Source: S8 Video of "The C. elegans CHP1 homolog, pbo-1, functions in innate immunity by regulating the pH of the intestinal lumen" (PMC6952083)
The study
The authors feed living C. elegans KR35, a dye that fluoresces when protonated (in acid) and is dark when deprotonated, to follow pH in the intestine. They compare wild type with mutants in proton-handling genes, on ordinary food (E. coli OP50) or on bacterial pathogens. PBO-1 is a calcium-binding protein thought to link calcium release to sodium/proton exchangers.

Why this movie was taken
It is one of a set filmed across genotypes and bacteria. It shows a freely moving pbo-1(sa7) loss-of-function adult fed the pathogen Pseudomonas aeruginosa and given KR35 (10 µM). One panel, widefield fluorescence on a stereomicroscope. Colour is a rainbow intensity map, not separate markers: blue is low signal, green higher, red the most intense (most acidic). Recorded at 10 frames per second; 300 frames, a clip of about 30 s. No clock or scale bar is visible, and head and tail are not labelled.

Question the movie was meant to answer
Where along the worm is KR35 fluorescence, how strong is it, and does its pattern change over the clip?

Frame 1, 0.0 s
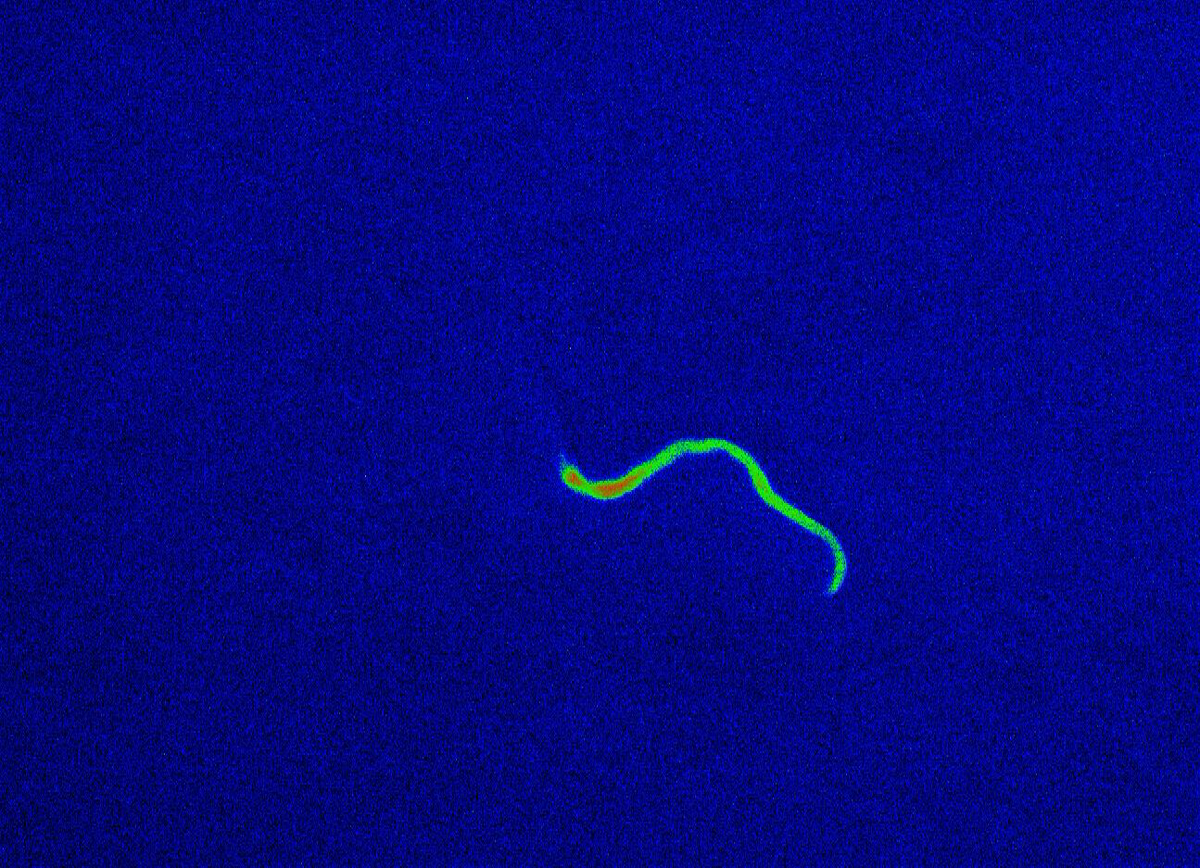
The intestine of *C. elegans* is a tube of 20 epithelial cells running from the pharynx to the rectum, and its cells pump and exchange protons across their membranes to keep the lumen acidic. In well-fed wild-type worms, other work shows a lumen that is more acidic toward the posterior. Roughly every 45 to 50 s, a calcium wave in the gut cells drives the defecation motor program, with proton movements and a brief acidification of the anterior lumen. PBO-1 is thought to couple that calcium to sodium/proton exchangers, so this mutant on *P. aeruginosa* tests how far the pH pattern survives without it. A 30 s clip could miss a cycle.

At the start, the intestine holds protonated KR35 along nearly all of its length, so the lumen is not uniformly neutral. Signal is strongest in two neighbouring stretches near one end, separated by a weaker gap, and moderate elsewhere, narrowing toward the other end. The strong region is probably the most acidic, but it is also broader, so more dye or thicker lumen contents could contribute. I can't yet say whether it is anterior or posterior: the unstained body is barely visible. The worm's bends show an active body-wall muscle posture.

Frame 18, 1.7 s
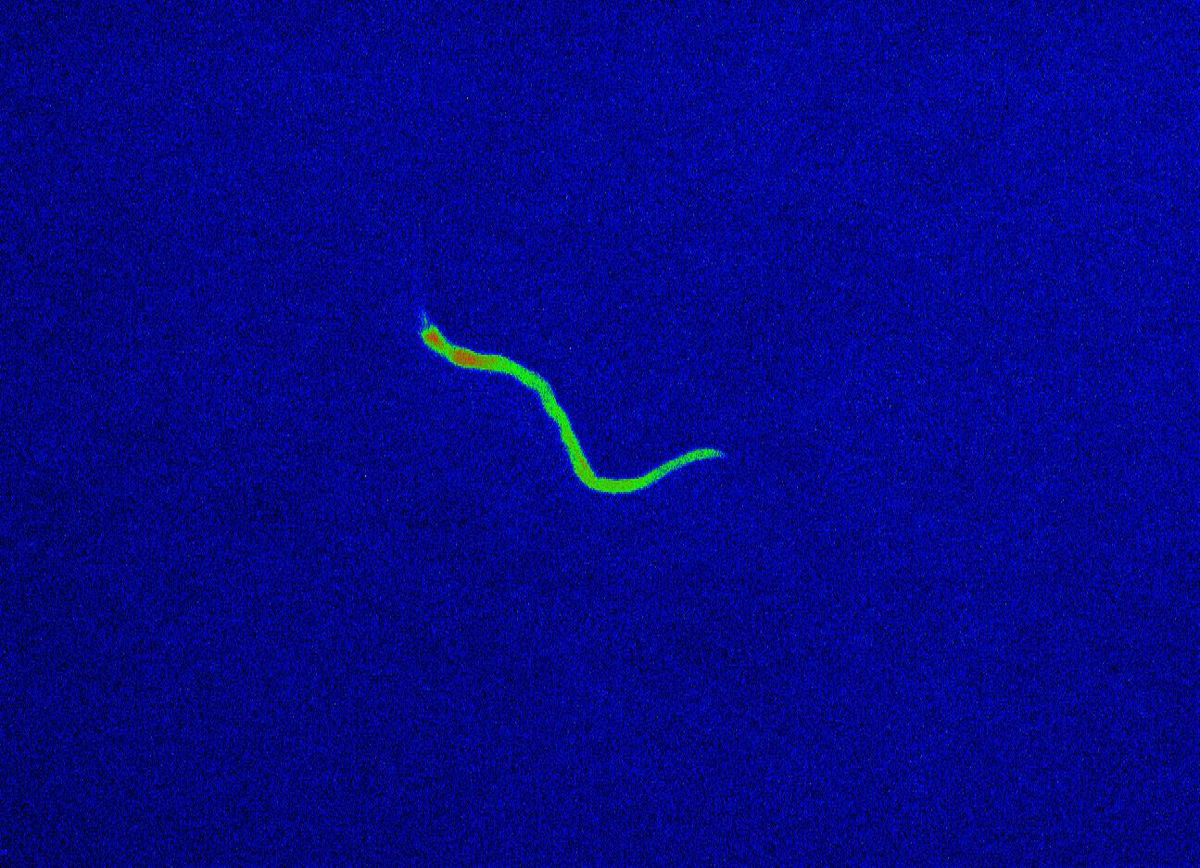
The worm crawls steadily with the strongly fluorescent end leading, covering about half the length of its stained gut in 1.7 s. Alternating dorsal and ventral body-wall muscle contractions send bends backward along the body. The trough that held the bright stretch at the start stays nearly fixed on the substrate while the body slides through it, so thrust is transmitted with little slip. A faint, thin extension swings from side to side ahead of the gut, probably the head and pharynx with a trace of dye. The strong region is therefore probably anterior intestine, although a reversal would also put the other end in front.

Both strong stretches keep their places along the gut through changing bends, so bending alone does not create them and no acid front is seen travelling. If this is the anterior, acid is concentrated opposite to the usual wild-type resting gradient. In wild type, anterior acidification lasts only seconds, so whether it persists here is still open.

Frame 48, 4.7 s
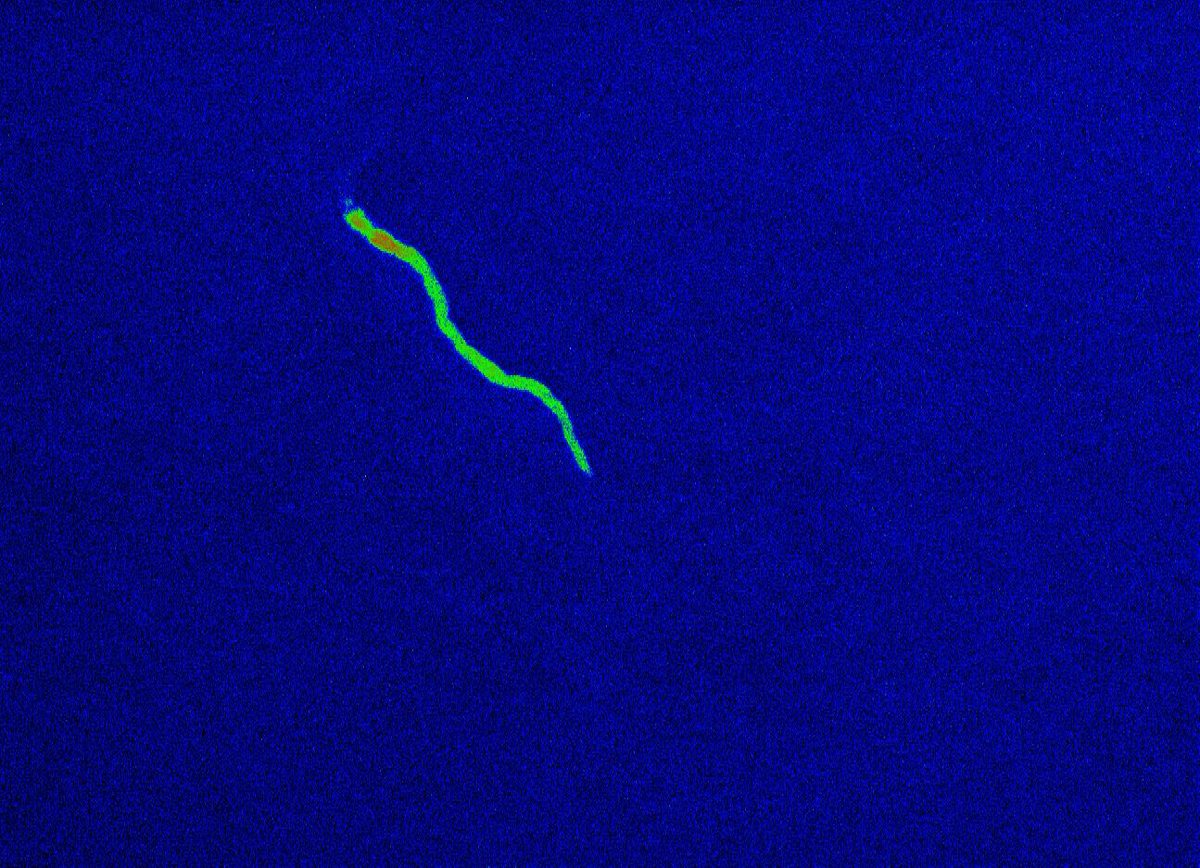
The worm interrupts its forward run with a brief reversal. It advances until about 2.7 s, slips back a short way along its own track by 3.2 s, then moves forward again to the present position. Such switches come from command interneurons shifting drive between the forward and backward motor neurons of the body wall. Because backing up is the short exception and the faint extension keeps sweeping from side to side ahead of the gut, the strongly fluorescent end is now more securely anterior. A tiny spot of dye just ahead of the gut is probably at the rear of the pharynx or its valve.

KR35 remains strongest in the same two anterior stretches through both directions of crawling, with no front moving along the lumen. Slight dimming there by 4.7 s is too small to call deprotonation. The anterior signal has lasted nearly 5 s, but a wild-type-like acid transient can last several seconds, so this is not yet proof of steady acidity.

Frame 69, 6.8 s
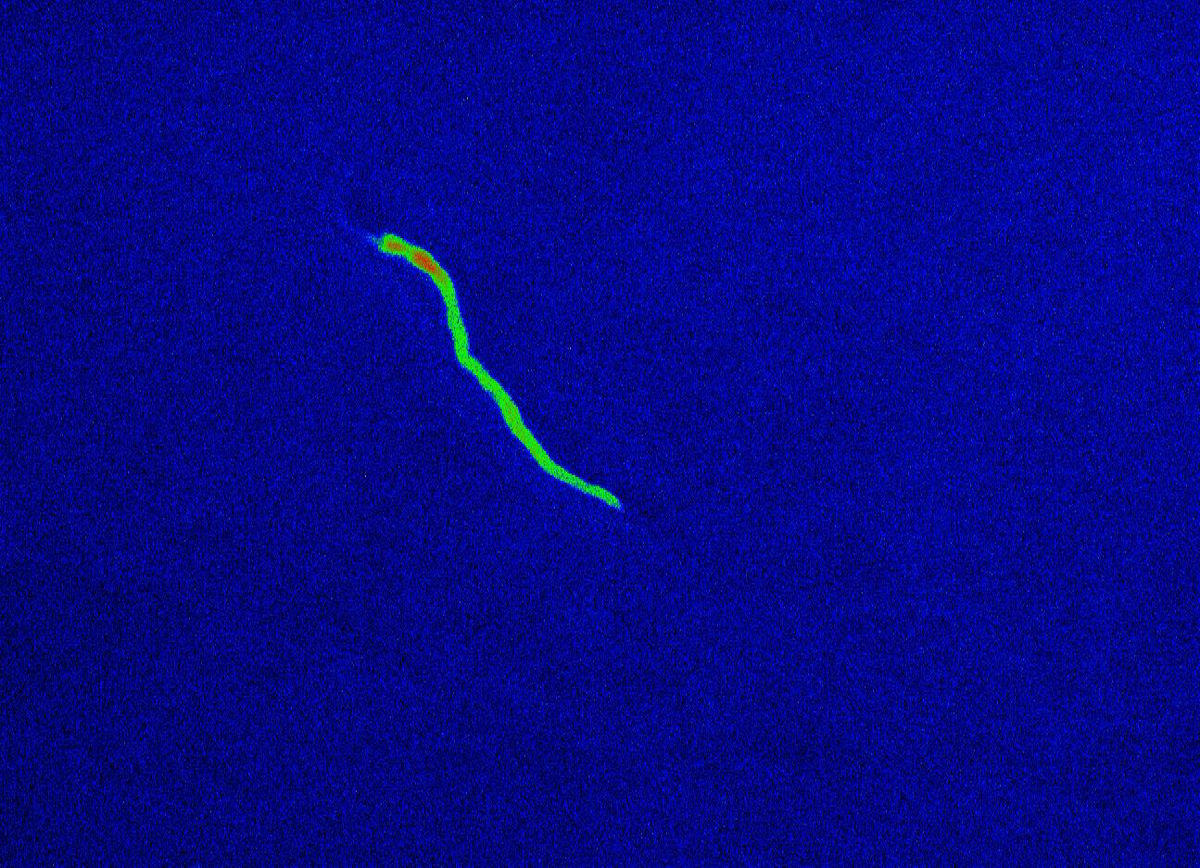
The worm makes a head-led turn while crawling forward. By 5.8 s the faint head extension has bent sharply to one side, and by 6.8 s the front of the gut has followed it round. Head and neck muscles set the new path, then body-wall bends pass backward so that each segment follows.

Not all the movement is the worm's own. It barely moves until 5.0 s, then the whole body shifts by about one-third of its stained gut length by 5.4 s with its bends unchanged, as expected if the plate or stage was moved. The short backward slip near 3 s was different: the gut slid tail-first through bends that stayed in place, so that was a true reversal.

KR35 stays strongest in the same two anterior stretches, with the rear one slightly stronger, and the more posterior gut stays moderate. Small brightness changes follow no sequence along the lumen. Nearly 7 s of this increasingly favours sustained anterior acidity or dye accumulation over a passing transient, but doesn't settle it.

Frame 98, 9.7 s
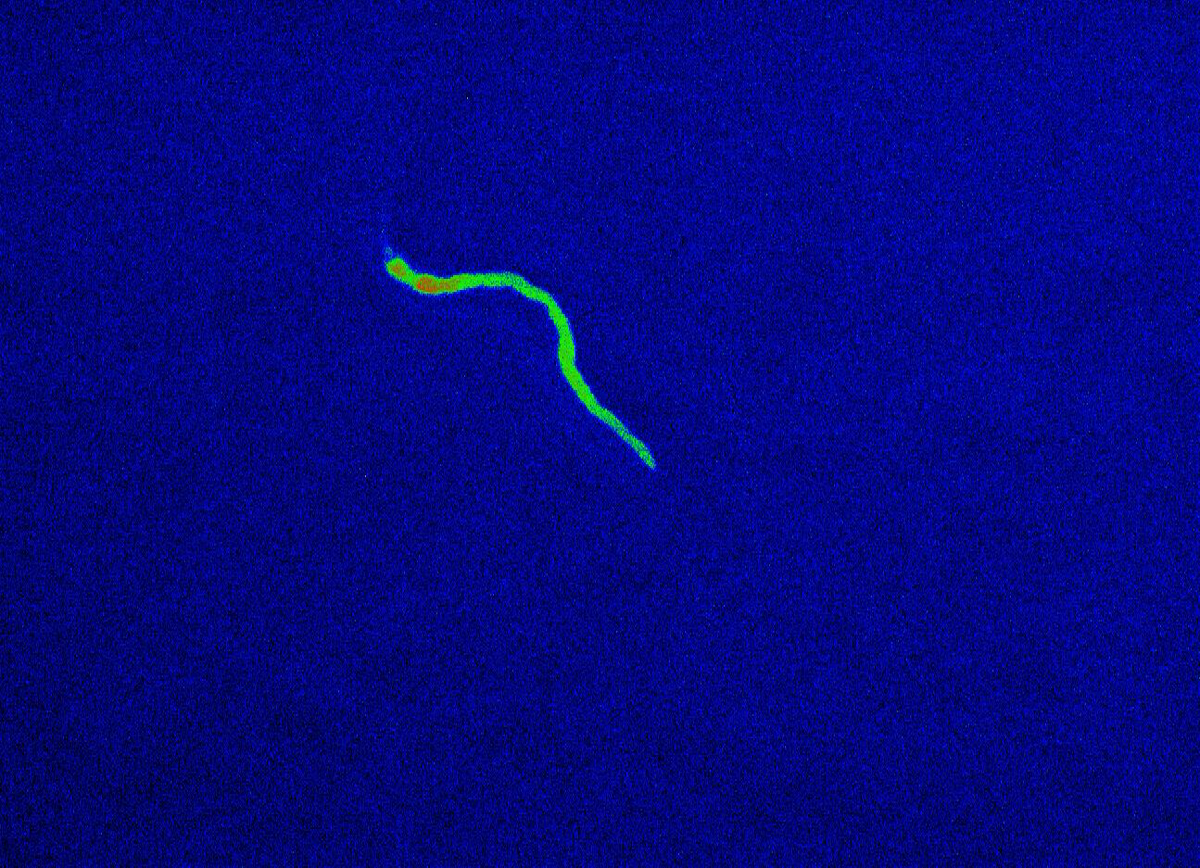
The worm is crawling forward in a regular rhythm, covering about 60% of its stained gut length between 6.8 and 9.2 s. Head and neck muscles swing the head out and back about once in 2.4 s, and body-wall muscles carry each bend backward. By 9.4 s the whole worm is displaced rearward by about 0.6 of its gut length, yet its bends keep passing toward the tail, as in forward crawling. The plate or stage was therefore moved again.

The stained gut keeps nearly the same length throughout, so no posterior body contraction is seen. In wild type this contraction opens a defecation cycle, but pbo mutants are classed as defective in it (PMC4388766), so its absence here says little about whether a cycle is running. KR35 remains strongest in the same two anterior stretches, especially the rear one, and weakest in the thin posterior end, whose flicker shows no clear trend. After nearly 10 s without an acid wave, the anterior signal looks more like a standing pattern, from either low pH or retained dye.

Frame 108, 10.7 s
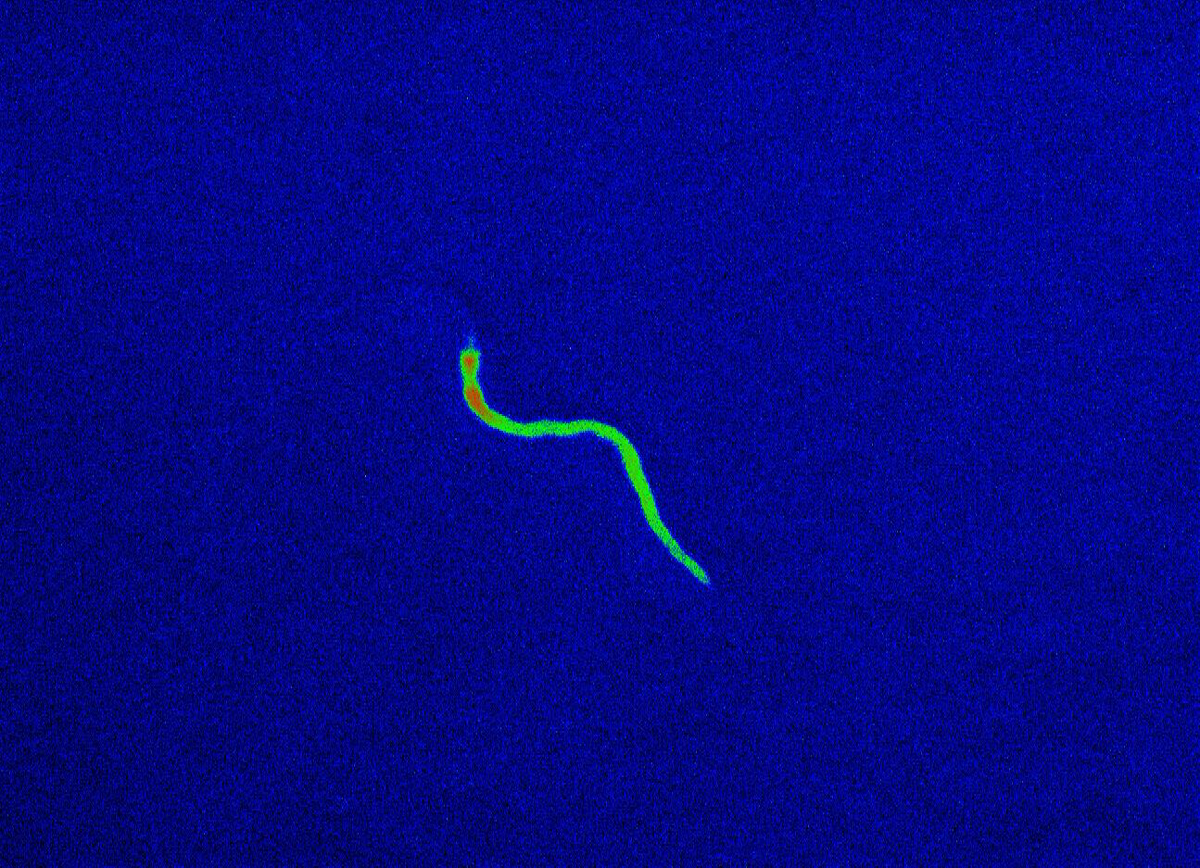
The worm resumes forward crawling after another passive displacement. Around 9.9 s the whole body jumps by a similar amount at every point within about 0.2 s, with its bends unchanged by 10.0 s, so the plate or stage was moved. The brief loss of signal is motion blur, not deprotonation, because the earlier intensity is back by 10.0 s.

From about 10.4 s, body-wall muscles drive the worm forward again: the anterior gut slides up out of a trough that stays nearly fixed on the substrate, and the tail follows. The faint head extension curls to one side by 10.7 s, so neck muscles are probably starting the next turn.

The two strongest KR35 stretches travel with the anterior gut, even as the rear one leaves the trough. The signal therefore belongs to a gut region, not to a bend. No front moves along the lumen and stained gut length hardly changes, so no acid wave or body contraction is seen; in this mutant a cycle could still run without them. Sustained acidity and retained dye both remain possible.

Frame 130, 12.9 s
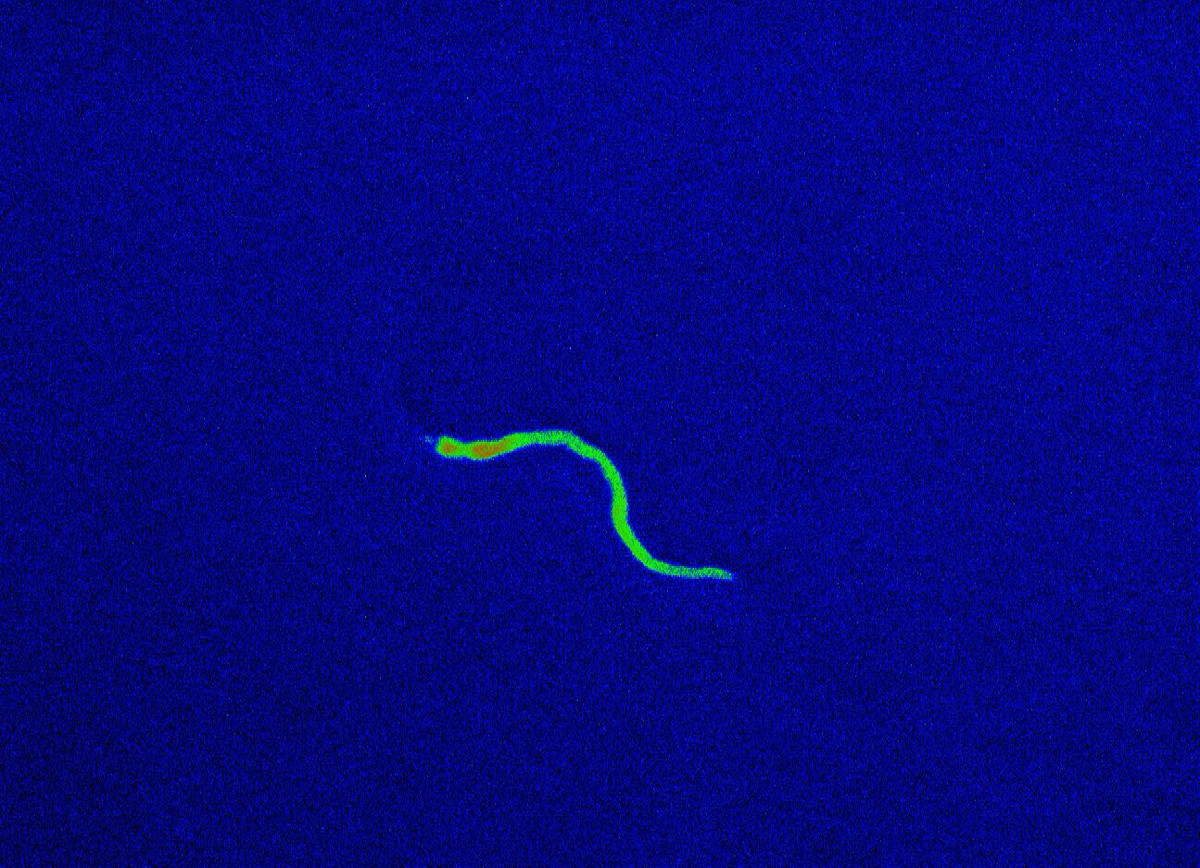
The worm completes the turn its neck muscles were starting at 10.7 s. Body-wall muscles push the anterior gut forward until 11.1 s, then it follows the head round the new bend by 11.4 s while the more posterior gut slides through the older trough. At 11.8 s two dim copies of the whole gut appear because the plate or stage moved during the exposure; this is neither tissue splitting nor loss of acid, since single-image intensity is back by 12.2 s. The worm advances only a little until 12.5 s, then crawls faster. The jolt may have slowed it briefly, but one slow step can't show that.

KR35 stays strongest in the same two anterior stretches, usually the rear one, through straight and curved postures. No front travels and stained gut length is essentially unchanged. At nearly 13 s, this pattern has outlasted a typical wild-type anterior acid transient, favouring a standing state. Whether that means persistently low pH or more retained dye remains open, because intensity alone can't separate them.

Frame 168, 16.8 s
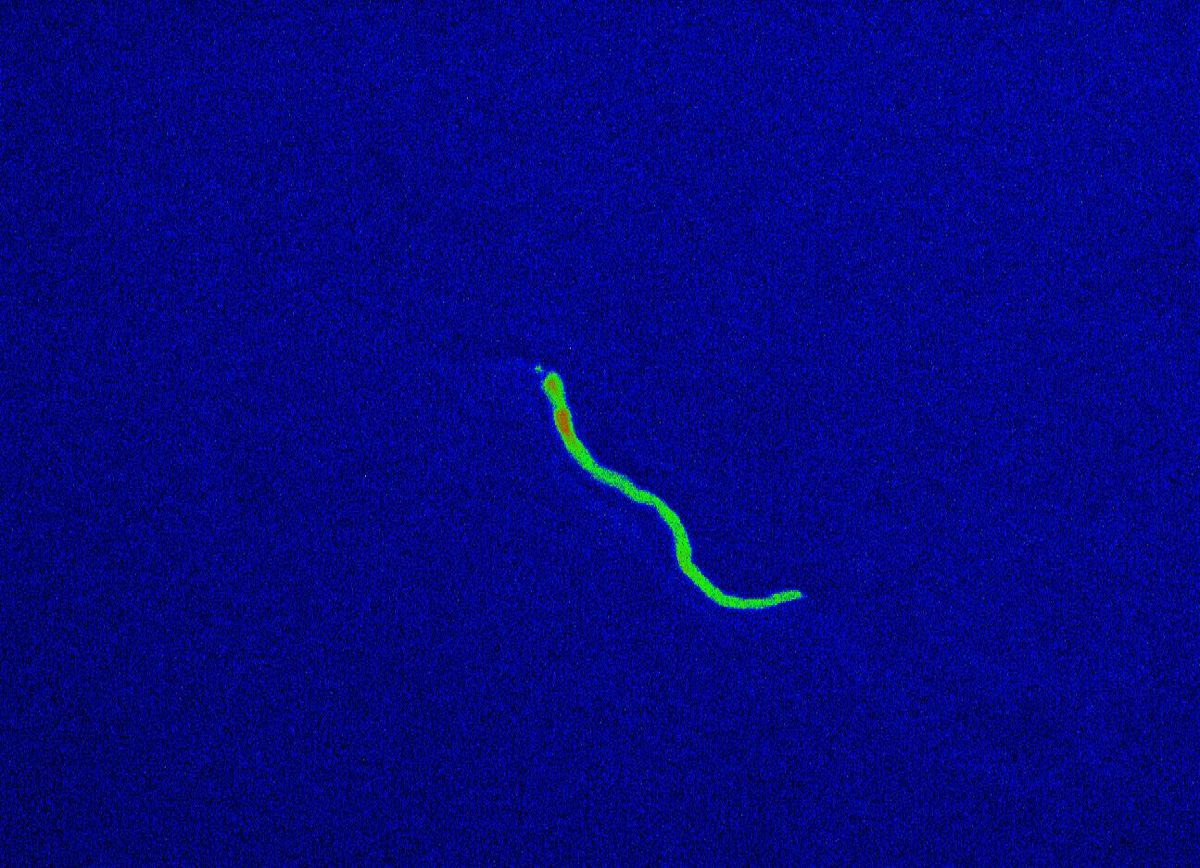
The worm empties its hindgut at about 14.6 s. From 14.4 s the posterior gut crumples into a tight zigzag, and at 14.6 s a small spot of protonated KR35 appears just behind its end, detached from it. The spot fades and the gut is smooth again by 14.8 s. This is probably an expulsion: enteric muscles squeeze the hindgut, and the ejected dye goes dark as it spreads or meets less acidic surroundings. Over the same half second the front stretch dims and the rear stretch comes to lie closer to the gut's front, as if an anterior body contraction pushed the pharynx back into it, though the sharp head swing may contribute. No clear posterior contraction precedes it.

Other work reports that pbo-1 mutants keep calcium oscillations and cycle length while losing the luminal proton wave (PMC9374441). This fits: the motor output runs, yet no acid front spreads.

The rear stretch keeps the strongest KR35 signal throughout. The front stretch, close to it until 13 s, partly recovers by 16.8 s but stays clearly weaker, through lost contents, higher pH, tilt or focus.

Forward crawling continues; plate or stage shifts displace the whole worm at about 14.0, 15.9 and 16.3 s.

